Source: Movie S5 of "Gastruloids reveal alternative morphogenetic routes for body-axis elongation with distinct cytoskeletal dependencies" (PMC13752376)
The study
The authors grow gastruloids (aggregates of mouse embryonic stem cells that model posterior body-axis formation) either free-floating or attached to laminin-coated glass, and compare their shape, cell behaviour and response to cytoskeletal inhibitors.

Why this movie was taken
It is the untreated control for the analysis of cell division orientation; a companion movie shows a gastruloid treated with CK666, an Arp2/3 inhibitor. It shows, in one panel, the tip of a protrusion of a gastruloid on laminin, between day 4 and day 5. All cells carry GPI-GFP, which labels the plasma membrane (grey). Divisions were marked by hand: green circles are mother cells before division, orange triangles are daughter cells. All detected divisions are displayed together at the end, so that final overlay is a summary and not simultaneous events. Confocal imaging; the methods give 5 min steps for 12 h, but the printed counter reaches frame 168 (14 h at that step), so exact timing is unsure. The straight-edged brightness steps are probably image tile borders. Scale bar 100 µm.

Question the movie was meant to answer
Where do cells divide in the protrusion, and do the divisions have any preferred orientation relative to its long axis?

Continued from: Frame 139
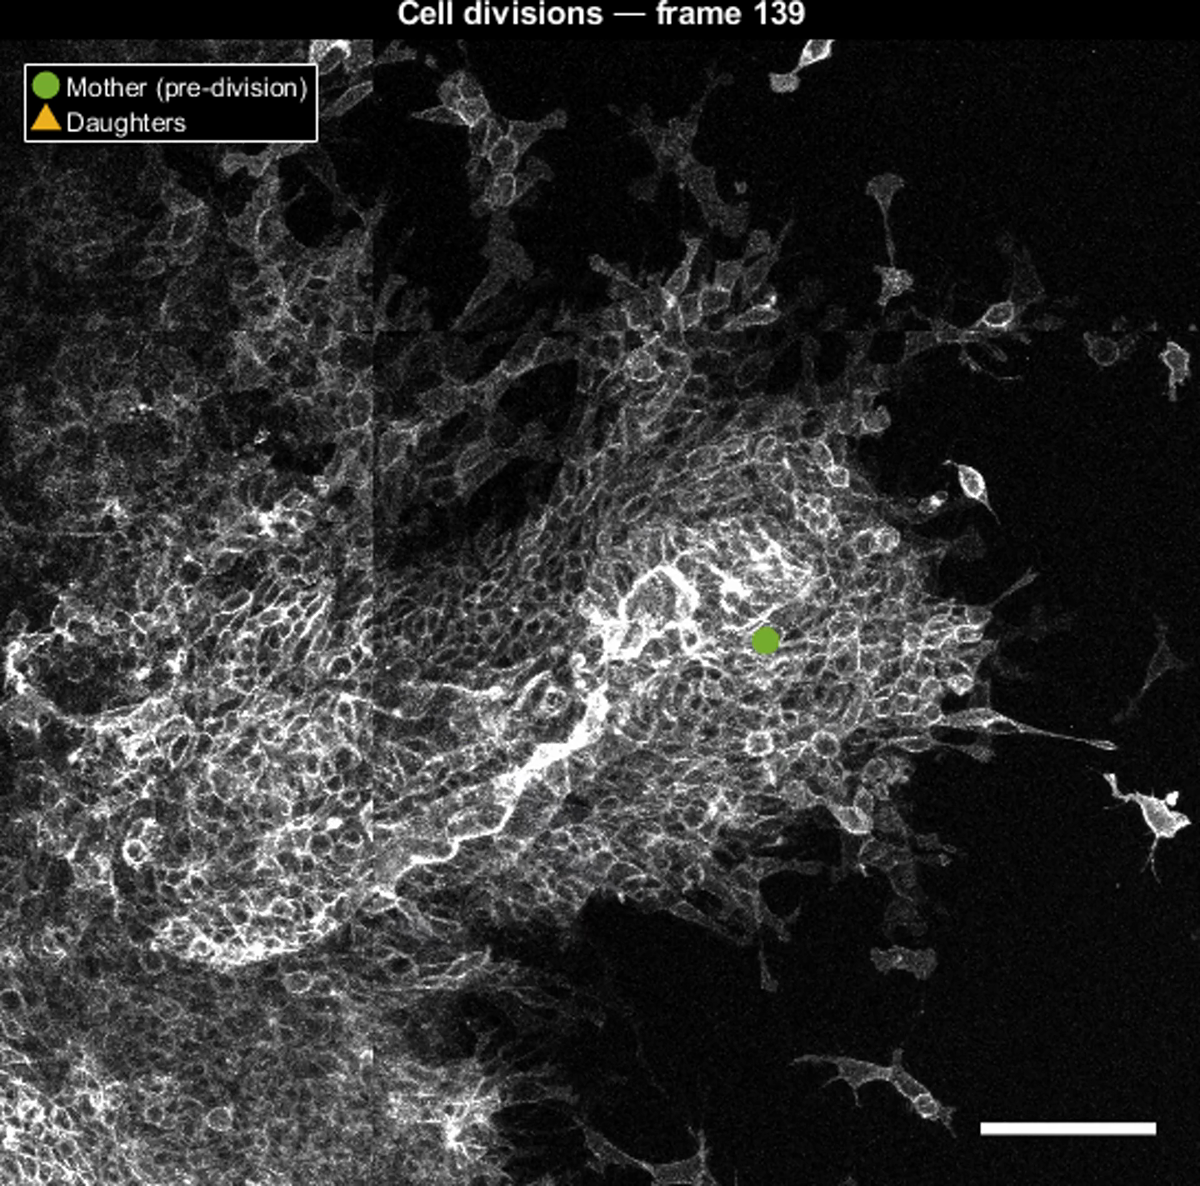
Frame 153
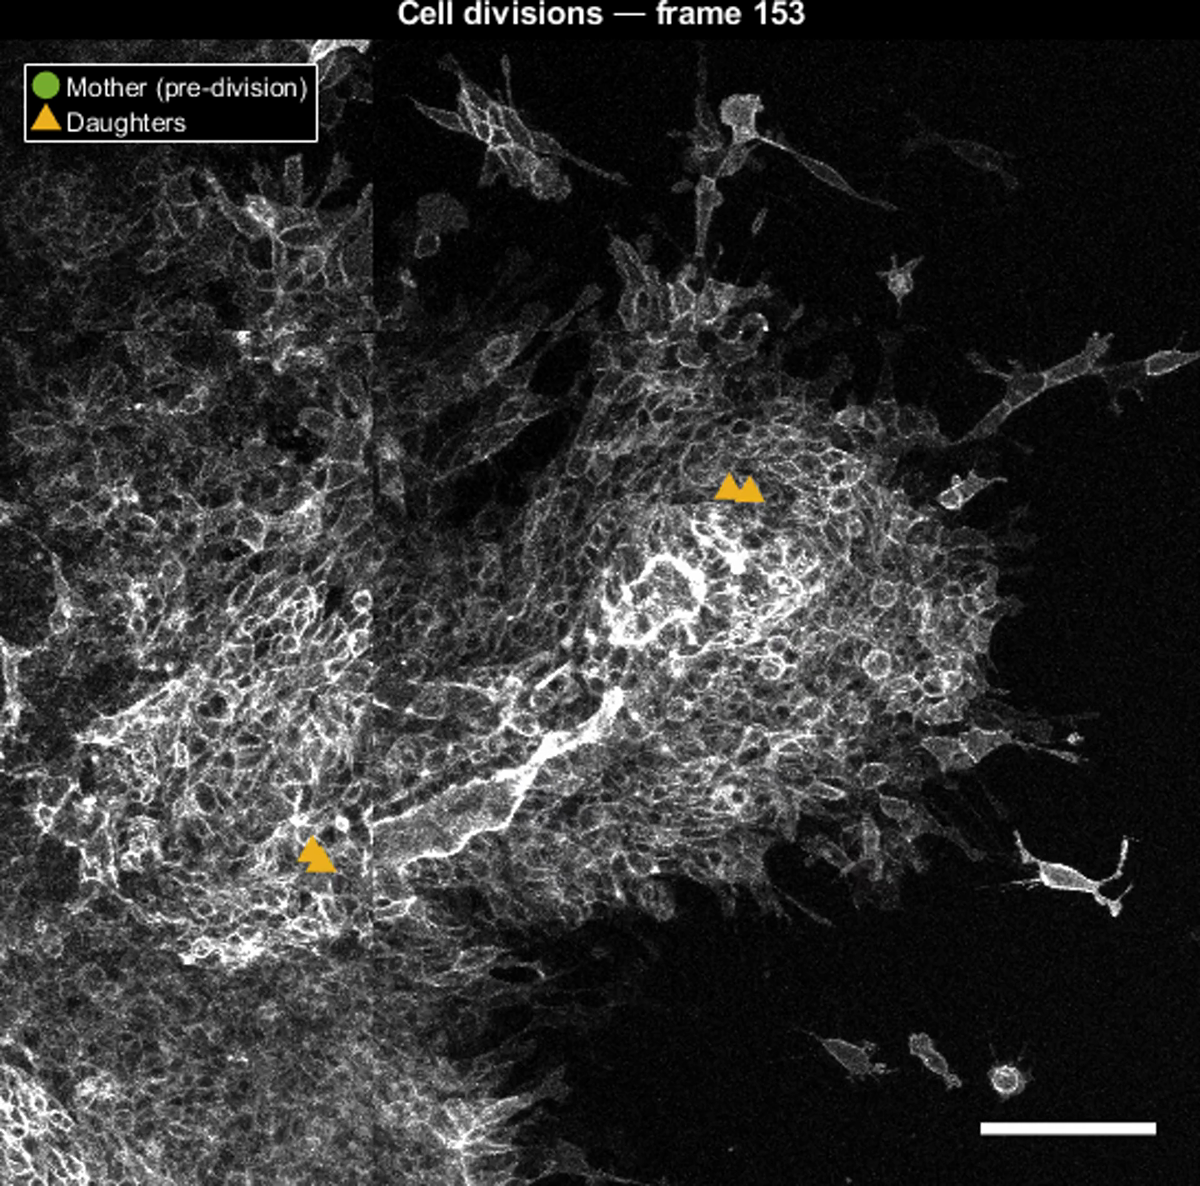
The internal interface in the neck looks more like a flattened cavity or folded surface than one line of contacts. Near the main mass its two membrane-rich edges were already 20-30 µm apart; the two-edged stretch now reaches further along the neck, partly because the tissue carries it forward. The space between carries even membrane signal rather than darkness, perhaps an apical surface seen face-on; fluid-driven opening or a focal shift could both separate the edges. The dome's loop persists and looks more closed.

Division differs between regions. Of five dome pairs, three lie within about 15° of the long axis, one near 35° and one near 50°. Of three in the main mass, two lie steeply across it.

Core and packed front both advance by roughly 10 µm. An edge cell retracts its long process, leaving a bright fragment on the laminin, then re-extends toward it. A detached cell repolarises and crawls back toward the flank. Farther below, two elongated cells joined by a bright straight junction contract together into round bodies with thin, probably retraction, fibres. As the junction was there beforehand, contraction of a pair explains this at least as well as mitosis.

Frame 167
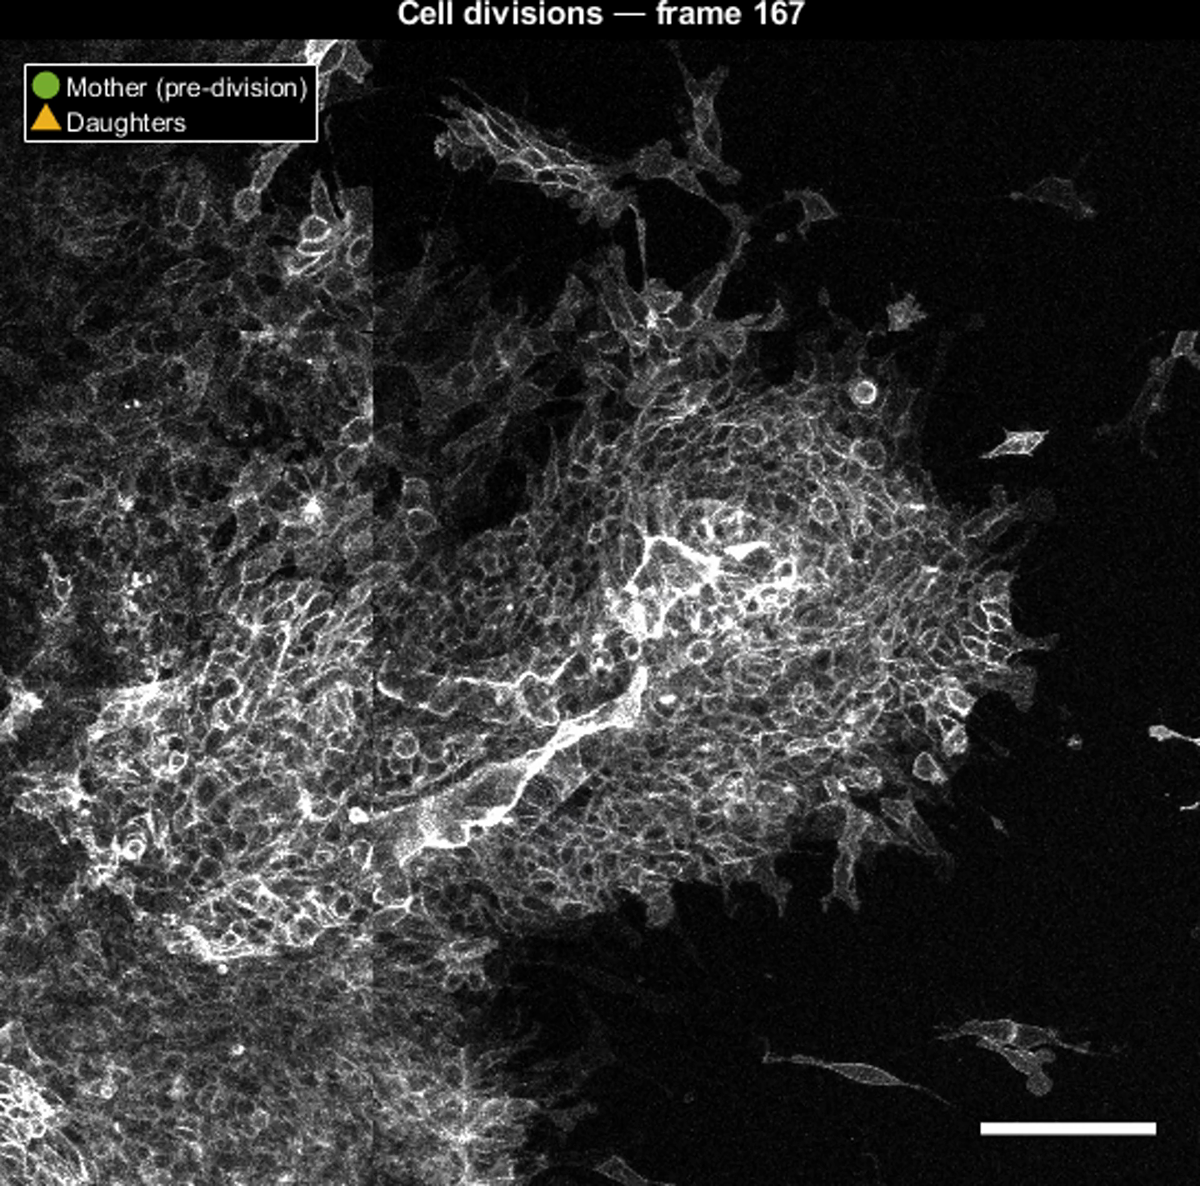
The protrusion's core and front keep advancing together, by roughly 10 µm, while the fragment left on the laminin stays put, so this is tissue movement rather than drift. Edge cells form a cohesive band with bright, straight junctions and short, blunt protrusions; they may pull collectively, though nothing here reports force.

Mothers marked on the dome's outer side, around the forward end of the neck interface and on the upper neck flank have each divided. Three of the four daughter pairs lie within about 30° of the long axis, the outermost within 15°; the fourth, at the interface's forward end, separates at nearly 60°.

The interface keeps its two edges, and a second membrane-rich line arches over it along the upper neck toward the dome's base. The dome's loop opens into an angular, branched structure, so it looks less stable than before. Remodelling of a small cavity or a changing focal plane could explain it.

The crawling cell beside the flank turns outward again and leaves the field, while the cell cluster above the dome stretches into contact with a strand reaching the tissue. The rounded pair below respreads into two cells with a bright cross-wall, as before it rounded, so no new division is needed. Another cell rounds up on the dome's upper edge, unmarked.

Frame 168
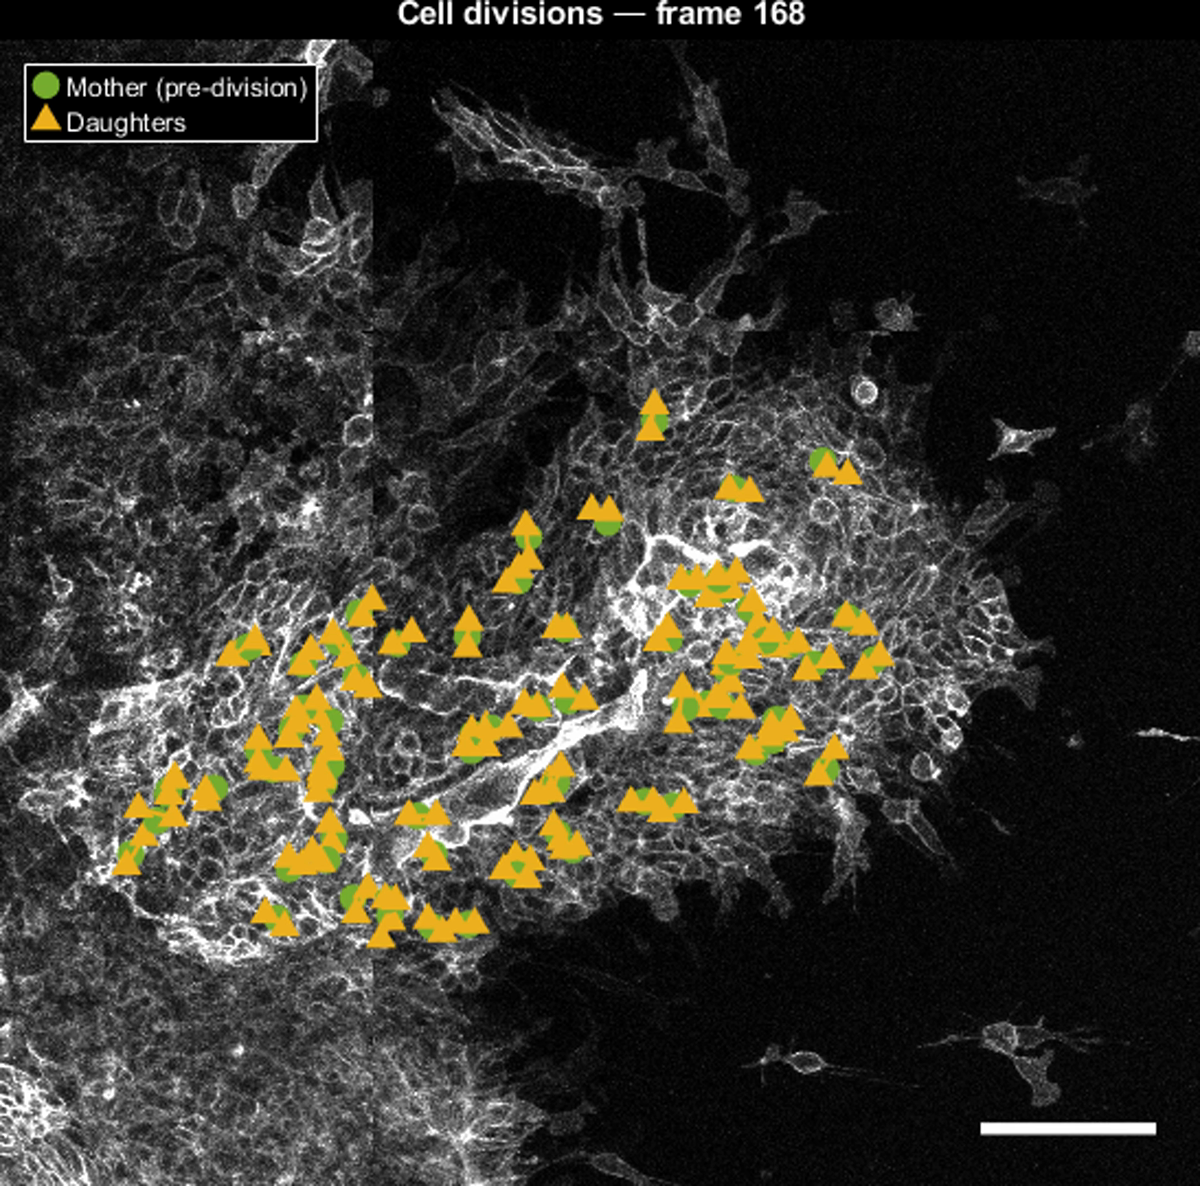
Over the recorded period the protrusion adds cells throughout its length rather than from a growth zone at its tip. The final overlay collects about 70 divisions: some 25 in the dome, 22 in the neck and 22 in the adjoining main mass. The leading side has almost none. Marks keep their original positions while the tissue has since advanced, but even when each division is compared with the edge at its own time, only two lie within about 50 µm of the front. Spread edge cells may be harder to score.

Daughter pairs lie along, across and oblique to the long axis, even among neighbours, yet not quite evenly. About 28 lie within 30° of the axis and 14 beyond 60°. The excess comes mainly from the dome, where 15 of 25 lie within 30°; the main mass shows none. This is a weak bias toward the long axis, sensitive to where the axis is drawn, and tilted divisions are foreshortened. Division therefore probably supplies cells and may contribute modestly to elongation, leaving migration or rearrangement as likelier main drivers; neither is tested here.

The tissue itself barely changes in this step. Below it, a detached spindle cell abruptly compacts, leaving thin fibres: contraction during migration or mitotic rounding.

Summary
The gastruloid's protrusion behaves as a cohesive tissue that spreads over laminin while its cells divide, move forward and sometimes escape. At frame 1, GPI-GFP outlines a packed dome joined to the main mass. Divisions are marked in dome, neck and main mass by frame 24 (about 2 h at 5 min steps, though timing is unsure) and continue to frame 164 (nearly 14 h). The packed front gains roughly 60-100 µm depending on direction, unevenly, with a burst at frame 114. The core instead creeps steadily: tracked tissue moves about 110-135 µm in the neck but 50-60 µm in the main mass behind and 50-100 µm in the dome. Edge-cell traction may contribute, since integrin-based adhesion supports actin-driven protrusion in other cells, but a neck moving faster than the dome also fits a push or inflow from behind; no force or actin was imaged.

Flank cells detach, repolarise and sometimes rejoin, so contact with the tissue is reversible; one detached edge cell blebs and fades, probably dying (frames 126-139). Inside, a membrane-rich interface runs through the neck by frame 73, shows two edges near the main mass by about frame 91 and is nearly continuous by frame 114.

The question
Partly answered. Location is fairly clear: about 70 divisions spread through the dome (about 25), neck (22) and adjoining main mass (22), with no growth zone at the tip. Only two lie within about 50 µm of the leading edge at the time they divide, though flat edge cells are harder to score. Unmarked outer regions of the main mass may not have been scored.

Orientation shows a weak preference for the long axis amid wide scatter. Taking the axis at 25°, along the direction in which the tissue moves, 28 of 69 pairs lie within 30° of it, 27 at 30-60° and 14 beyond; the mean deviation is 38°, against 45° for random axes (p about 0.015). The dome carries most of it (mean 29°, 15 of 25 within 30°), the neck is intermediate (38°) and the main mass shows none (49°). The split by region was made after looking, the result weakens if the axis is drawn steeper, and tilted divisions are foreshortened, so this needs more gastruloids. The same measurement on the CK666 companion (86 pairs) finds no preferred direction, but that is one sample each. This control does not test whether division is required for elongation.

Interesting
1. The tissue may build an apical surface or lumen. The interface persists from frame 73 with edges 20-30 µm apart near the main mass, the two-edged stretch extends along the neck by frame 153, and a second line arches over it by frame 167. GPI-anchored proteins are apically enriched in polarised epithelia (PMC11106487). I am moderately confident it is a real structure, less so that it is apical, because focus varies. Z-stacks with ZO-1, podocalyxin and laminin staining would test this.

2. Marked divisions look too few to grow the protrusion. The tissue beyond the neck's base gains about 40% in area, roughly 35,000 µm², whereas its 47 marked divisions would add only some 5,000-7,000 µm² if cells are about 12 µm across. Inflow from behind, flattening or undetected divisions must supply the rest. Front cells also spread 30 µm ahead of a nearly still core at frame 114, so pulling and pushing may both act. Confidence is moderate for the movement, low for the mechanism. In model simulations, crawling with differential adhesion can elongate gastruloids (PMC10866519). Traction microscopy, laser cuts before and behind the neck, and a division block would separate these.

3. Escaped cells may repolarise on contact. Two elongated cells meet and part by frame 139, and another changes polarity repeatedly beside the flank. This resembles contact inhibition of locomotion, but with few encounters confidence is low. Other cells stay joined across bright cross-walls while they round up and respread together (frames 105-139 and 149-159), so rounding here is not a safe sign of mitosis. Tracking many collisions with a Rac sensor, with and without N-cadherin blockade, and a nuclear marker would test both.

